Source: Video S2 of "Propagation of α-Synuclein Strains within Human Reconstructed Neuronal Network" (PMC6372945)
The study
The authors grow cortical neurons made from induced pluripotent stem cells of a healthy human donor in microfluidic chips, where a proximal and a distal chamber are joined by microchannels that let axons through. They add two structurally different assemblies of human α-synuclein, called fibrils and ribbons, and follow what becomes of them.

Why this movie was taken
30-day-old networks were given Atto-550-labelled α-synuclein in the proximal chamber only, and the distal chamber was filmed live where the microchannels open into it. This file should be the fibril recording; its companion shows ribbons, and no label in the frames confirms which is which. Red is taken to be the Atto-550 label on the added α-synuclein; grey is a transmitted-light view of the cells and their processes. The related analysis used recordings about 24 h after loading. Single panel; the printed clock runs from 0 to 99 s. Scale bar 50 µm. Which side the microchannels lie on is not marked.

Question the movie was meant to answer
How does the labelled α-synuclein behave over time in the axons at the microchannel exit, and if it moves, in which directions and how fast?

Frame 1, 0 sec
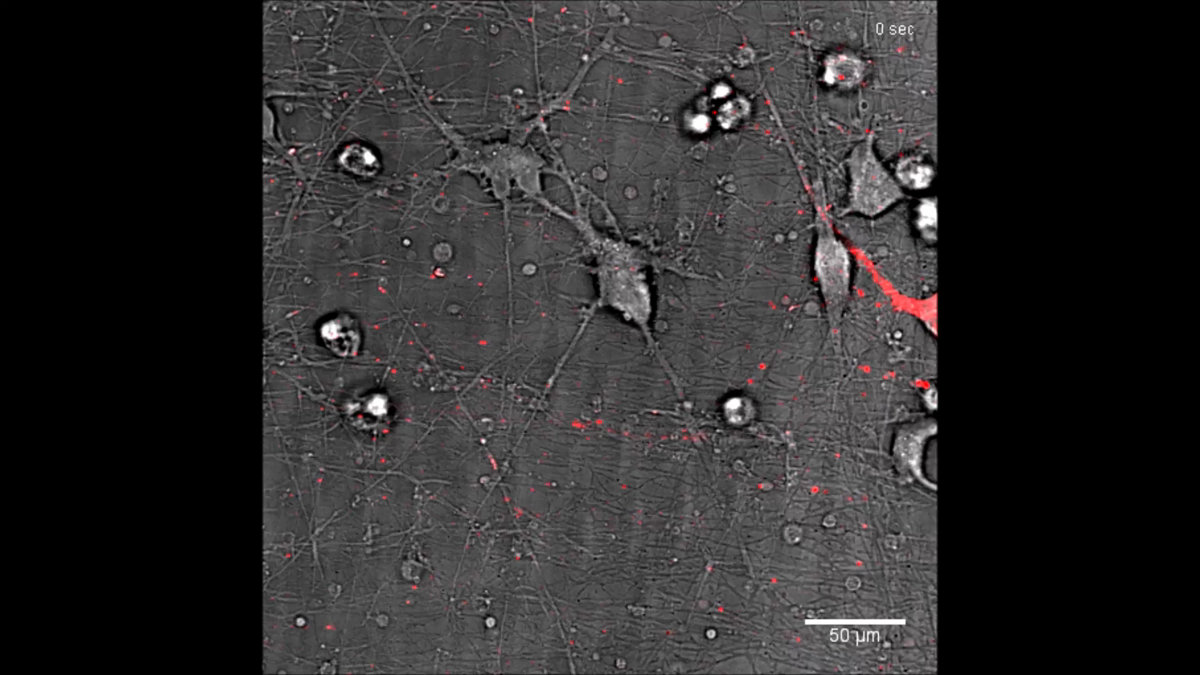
The distal chamber holds a mat of fine neurites, many running roughly parallel as expected of axons emerging from microchannels, among resident neurons with broad cell bodies and thicker processes. Rounded, highly refractile cells are probably dying or dead. α-Synuclein fibrils were added only to the proximal chamber, so label here most likely came through axons. In other neurons, such assemblies are endocytosed, held in endosomes and lysosomes, and hauled along microtubules by kinesin toward axon tips or by dynein toward cell bodies. Fast transport at about 0.5–3 µm/s would carry a vesicle tens of micrometres or more within this 99 s recording, whereas stalled or surface-stuck aggregates would stay put.

At the start, Atto-550 α-synuclein is already distal and mostly packaged as discrete puncta, scattered through the neurite mat and strung like beads along a bundle below the central neurons. That pattern fits vesicular cargo, though one frame cannot separate internal from adherent particles. One cell at the edge differs: label fills its thick process almost continuously, perhaps because it is heavily loaded or damaged, while the spindle-shaped neuron beside it carries only a few puncta. Motion is not yet testable, and without knowing the channel side, direction cannot be called anterograde or retrograde.

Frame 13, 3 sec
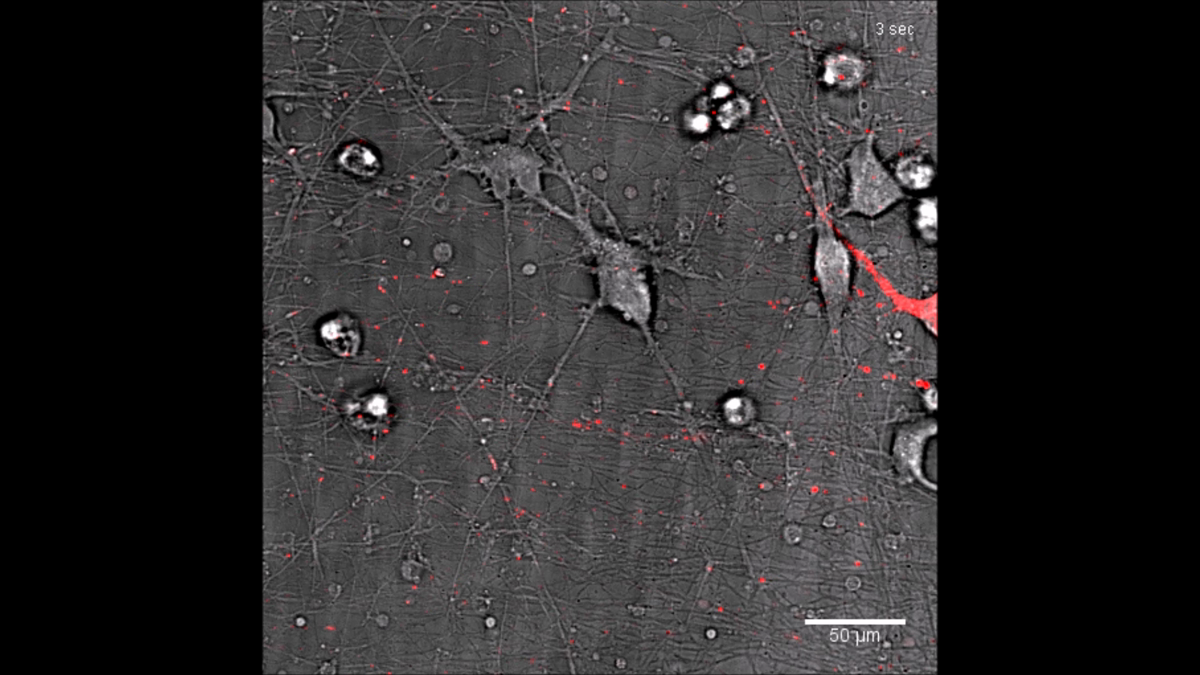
Some axons are already carrying α-synuclein cargo both ways at fast-transport speed, while most of the label sits still. Below the central bundle, one punctum runs about 22 µm toward the spindle-shaped neuron's side at 6–7 µm/s, while another approaches it from that side at only 2–3 µm/s. Beyond the lower end of the spindle neuron, a bright punctum travels about 4–5 µm away from that neuron's side, near 1.2 µm/s. Another, beside the neuron's upper process, creeps about 4 µm the opposite way, toward the heavily labelled process. A small pair near a stationary label-capped particle also shifts along the neurite axis, but its identity between frames is less secure. Neighbouring puncta hold position, ruling out drift of the whole field.

Directed runs of this kind fit microtubule motors pulling endosomes or lysosomes that contain the assemblies, probably both kinesin- and dynein-driven, although neither the compartment nor the motor is labelled. Bright deposits in the central bundle stay put; they may be paused organelles or aggregates stuck to the surface. The heavily labelled process is unchanged.

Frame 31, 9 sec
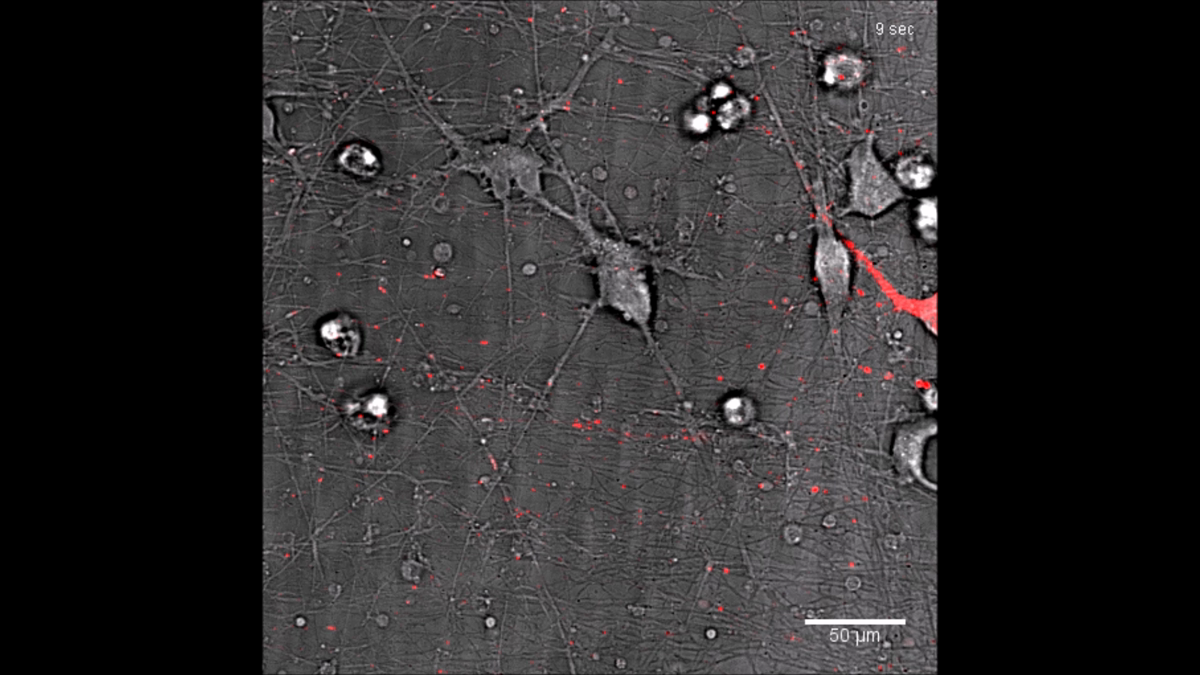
Axonal motors keep hauling α-synuclein cargo both ways, and the two directions differ in speed. Near the spindle-shaped neuron several particles lead away from its side, the direction most bright movers here share. The punctum beyond its lower end covers another 10 µm or so, about 1.8 µm/s in uneven steps, as when an organelle pauses or changes its set of engaged motors. Farther below, another runs about 18 µm the same way near 3 µm/s, and a third about 7 µm.

The opposite, counter direction carries faster cargo. The punctum below the central bundle runs on for about 39 µm at 6–7 µm/s, passing the slower one coming toward it, and neither stops, so they probably use separate tracks. Another, on the far side of the mat, covers about 29 µm near 9 µm/s. These speeds are high for an endosome or lysosome, but carriers of the membrane protein APP have been reported at 2–10 µm/s in neurons (PMC5406469). Such directed travel excludes diffusion of surface-bound aggregates.

The punctum beside the upper process creeps a further 2–3 µm counter. The pair near the label-capped particle has made no net progress. Most deposits, including those in the central bundle, remain immobile.

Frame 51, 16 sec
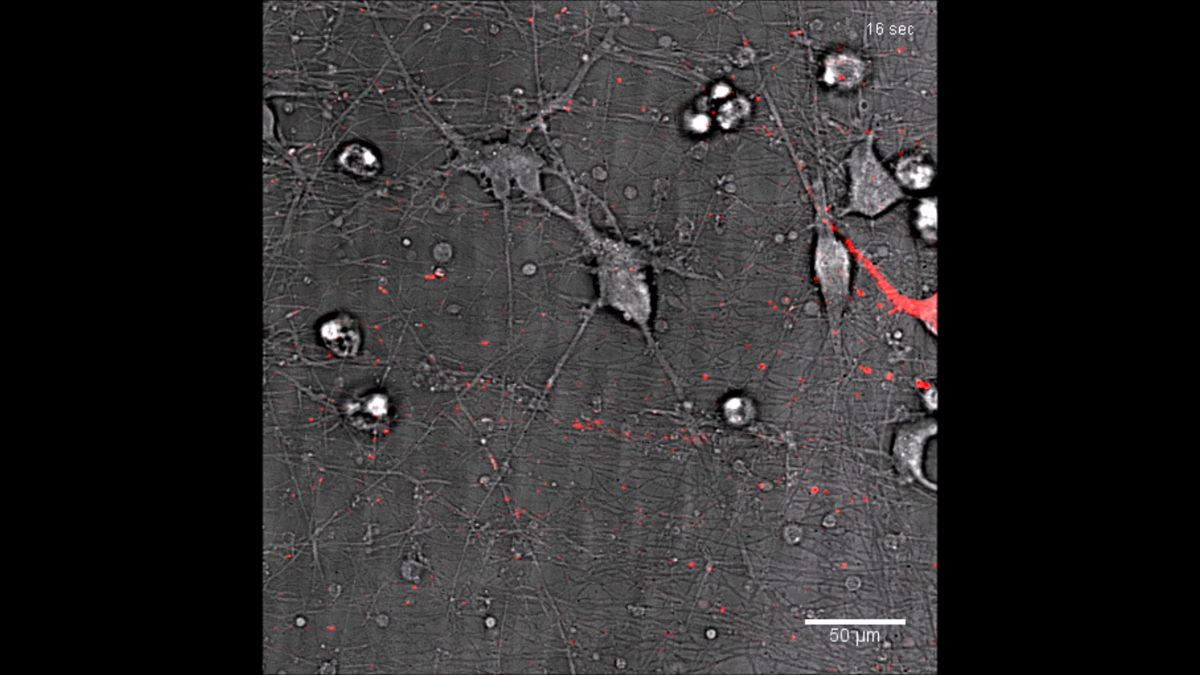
Axonal transport of α-synuclein continues both ways: prevailing-direction cargo moves at 1–3 µm/s and often pauses, while counter-directional cargo runs faster. On the far side of the mat, left of the central cells, one punctum runs about 40 µm counter at near 7 µm/s up to the deposit beside a small refractile body. Low beneath the spindle-shaped neuron, another covers about 27 µm the same way at 8 µm/s, and the punctum below the central bundle keeps going at about 4 µm/s. Opposite runs at such different speeds suggest different motors or kinds of carrier for the two directions.

Left of the stationary bright punctum below the spindle neuron, one particle advances steadily in the prevailing direction, about 7 µm at 1 µm/s. Deeper in the parallel neurites, another covers roughly 7–10 µm after a pause.

Lower still, a punctum moves some 18 µm straight through the position of a stationary one at a nearly constant 2–3 µm/s. The parked one remains, so the mover passed on its own or a neighbouring track, without capture or fusion.

The counter-moving punctum beside the spindle neuron advances another 6 µm into the junction with the heavily labelled process. Most other deposits remain immobile.

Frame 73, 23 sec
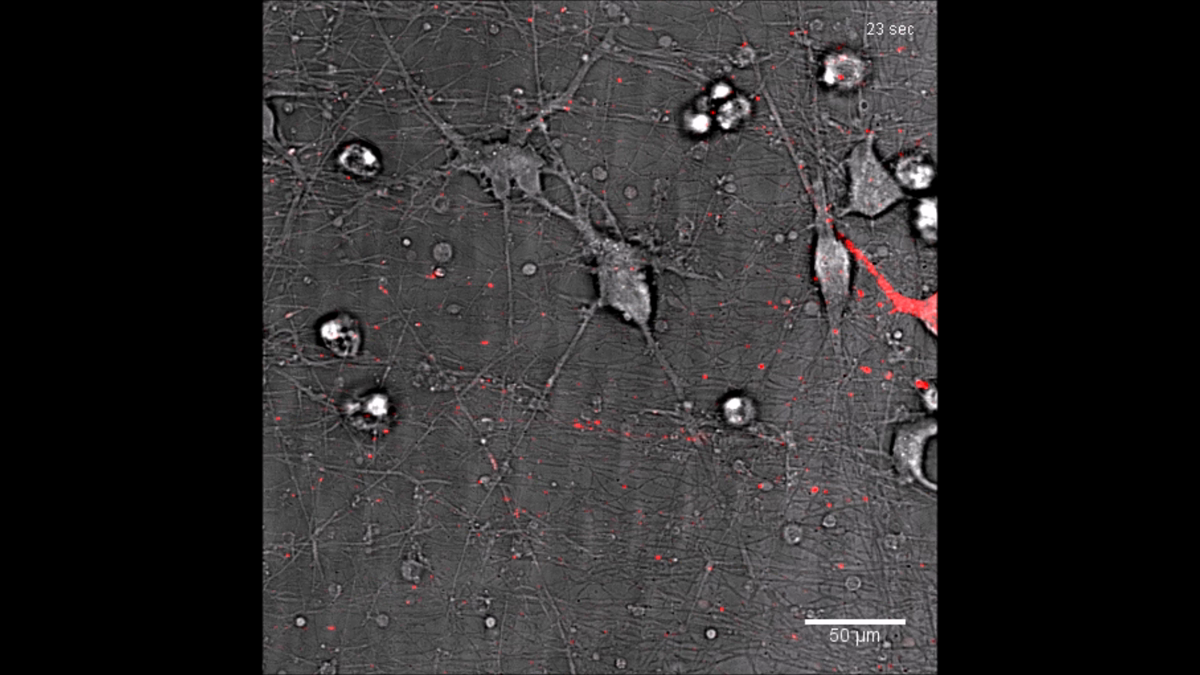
Axons keep carrying α-synuclein cargo both ways, and one fast counter-directional cargo now brakes and stops. On the far side of the mat, left of and below the upper central cell bodies, the particle that ran up to the deposit beside the small refractile body continues past it for about 25 µm, slowing to near 4 µm/s, and comes to rest. The deposit therefore did not hold it, so it was passing through rather than docked. A slower punctum leaves the same place in its wake, covering about 14 µm at 2 µm/s. Along the central neurons another counter run covers some 37 µm at about 5 µm/s.

The low punctum that passed the stationary one keeps the prevailing direction, covering about 16–17 µm in 7 s (near 2.4 µm/s) without a clear pause, so its motors stay engaged throughout. Dynein and kinesin driving opposite runs would explain the two-way traffic, but neighbouring neurites could also have opposite polarity.

A particle below the spindle neuron creeps only about 3 µm, in the prevailing direction. Most deposits, including those in the central bundle, remain parked, and the label-filled process stays filled.

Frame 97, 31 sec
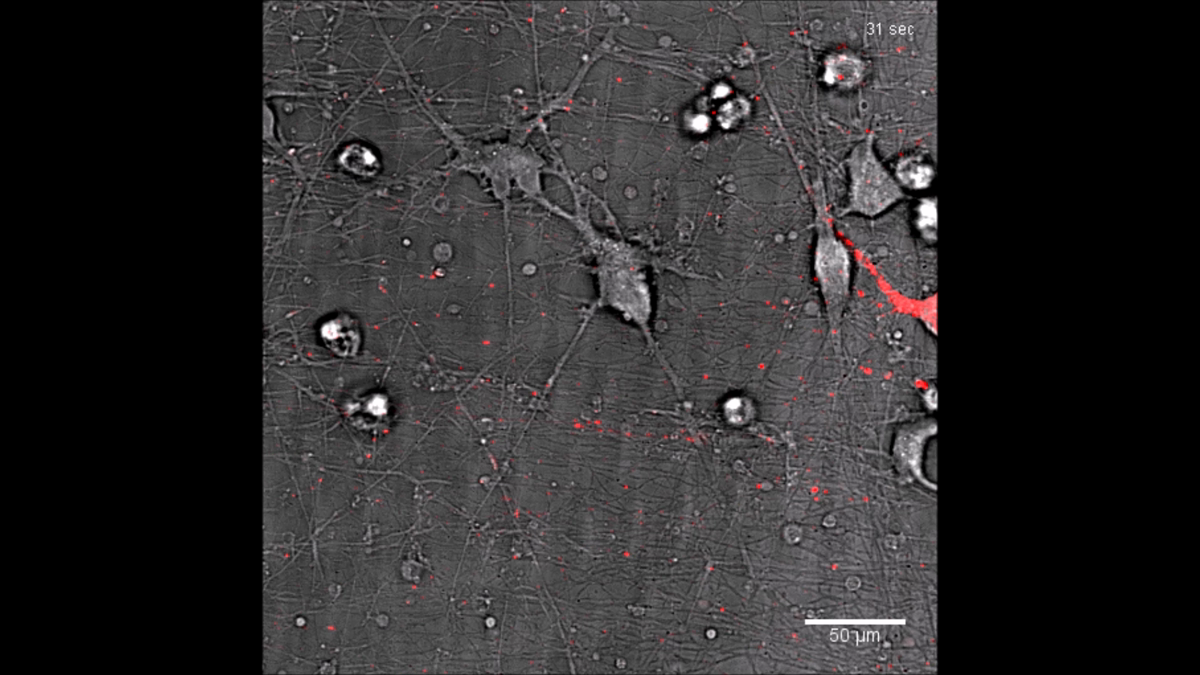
Axonal motors are now producing strikingly different behaviour in individual cargoes: steady slow runs, long waits and fast counter runs. The punctum low in the mat covers another 16 µm or so in the prevailing direction (about 2 µm/s), without a clear stop. Deeper below the spindle-shaped neuron, another waits about 2–3 s, then advances 9–10 µm the same way, mostly at 1.5–2 µm/s, as if its motors had re-engaged.

Counter traffic is busy. One punctum crosses from between the lower central neuron and the spindle neuron to the spindle's lower end, about 35 µm at near 8 µm/s. Another covers about 40 µm low in the mat at 5 µm/s, and a third about 39 µm beyond the upper central neuron at 5 µm/s. By contrast, the particle that ran counter across the mat stays almost halted. Tethering, an obstacle or opposing motors on the same organelle could each stop it.

A few other puncta creep 2–3 µm in the prevailing direction, while the central-bundle deposits mostly stay parked. The heavily labelled process looks somewhat more beaded near its narrow end, but a focus change could cause this.

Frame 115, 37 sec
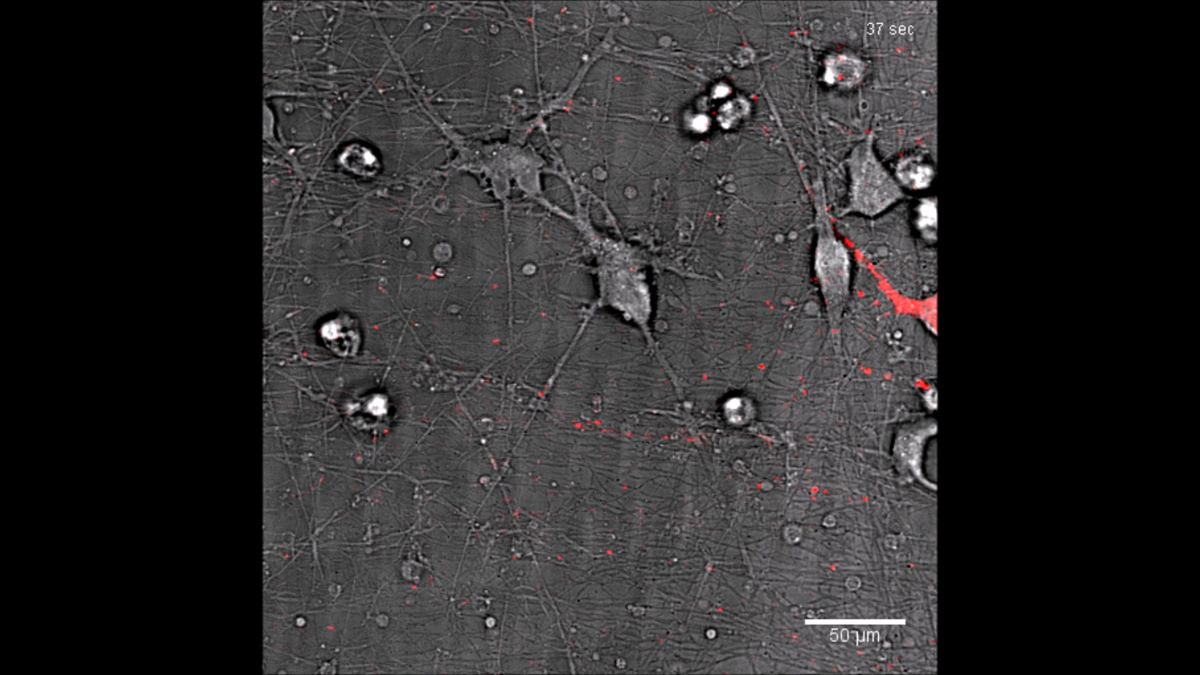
Individual axonal cargoes are switching between running and stopping within seconds, and traffic still goes both ways. Deeper below the spindle-shaped neuron, the punctum that re-engaged travels about 13 µm in the prevailing direction, mostly in the first 4 s, passing a parked punctum and then slowing to under 1 µm/s, perhaps through motor detachment, tethering or a local obstacle. Low in the mat, the long-running one gains only about 8 µm, so it has slowed to about 1.4 µm/s.

Fast counter cargo does not show such braking. The punctum that reached the spindle neuron's lower end continues past it for some 30 µm at 6–7 µm/s, the low one covers another 30 µm at 5 µm/s, and one beyond the upper central neuron about 25 µm at 5 µm/s. Fast movement is not confined to that side: near the lower edge of the mat, a punctum covers about 34 µm in the prevailing direction at nearly 6 µm/s. Below the halted counter-directional particle, another shifts some 5–7 µm counter and stops.

Central-bundle deposits mostly stay parked. The heavily loaded process shows dimmer, more broken label at its narrow end beside the spindle neuron. That could be label redistributing or the process deteriorating, though a focus shift remains possible.

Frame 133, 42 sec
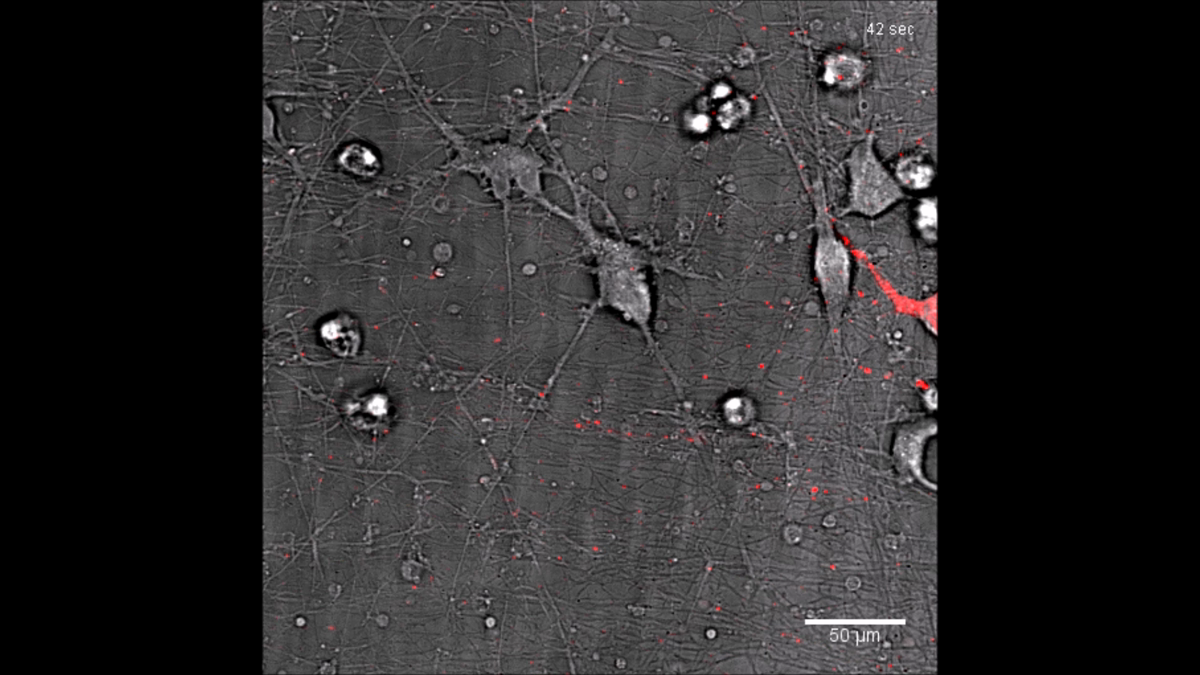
Axonal motors keep moving individual α-synuclein cargoes both ways while neighbouring deposits stay parked. The punctum deeper below the spindle-shaped neuron, which had just slowed, resumes at once and covers about 12 µm in the prevailing direction at near 2 µm/s, while those around it barely move. Side-by-side running and stopping argues for local control of each organelle, through its own motors, tethers or track, rather than a general failure of transport. The long-running cargo low in the mat gains about 7 µm, averaging 1.2 µm/s, slow but not stopped.

From beside the lower central neuron, a new punctum runs about 36 µm counter, toward the spindle neuron, at 7 µm/s. Near the lower edge of the mat, the fast prevailing-direction cargo runs on for about 39 µm at nearly 7 µm/s, so speed alone does not reveal direction. The first counter-directional particle remains nearly halted. Most central-bundle deposits also hold position.

In the heavily loaded process, the label looks smoother along most of the shaft, with one bright bead near the narrow end. Label dims slightly at about 38 s across the field, parked puncta included, so a focus or detection shift explains the narrow end's dimming better than deterioration.

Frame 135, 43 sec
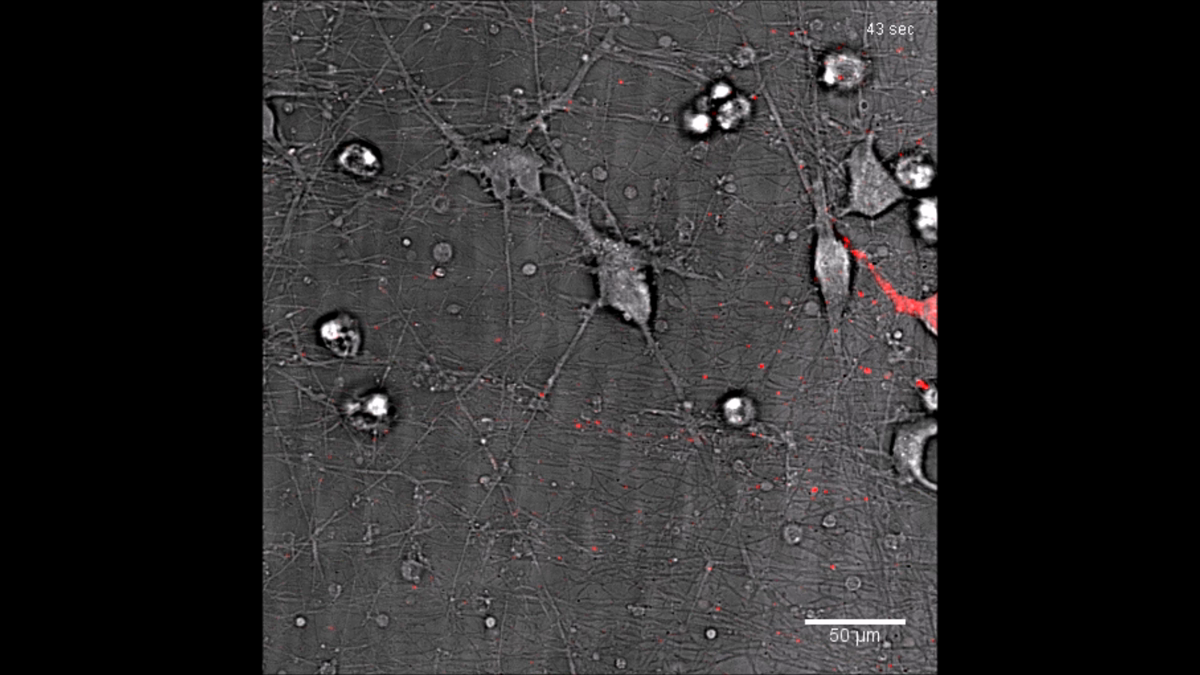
Axonal motors carry α-synuclein cargo in opposite directions within the same patch of mat, in a step of only about 0.65 s. Between the lower central neuron and the spindle-shaped neuron, the punctum that set out from beside the central neuron moves another 4–5 µm toward the spindle neuron. Another, beside the spindle neuron's lower process, moves about 4 µm away from it. Both shifts follow the parallel neurites, while brighter puncta between them stay put, so neither field drift nor flow explains them. Both correspond to roughly 6–7 µm/s. For the first that continues a run of several seconds; for the second, which had been moving near 1 µm/s, it is a single jump and less secure. Kinesin and dynein, or axons of opposite polarity, could still explain the pattern.

The cargo lower in this cluster advances about 1 µm, which over so short a step is its usual 1.5–2 µm/s run rather than a pause; central-bundle deposits remain parked. The heavily loaded process looks beaded again within this step, which favours focus fluctuation over deterioration.

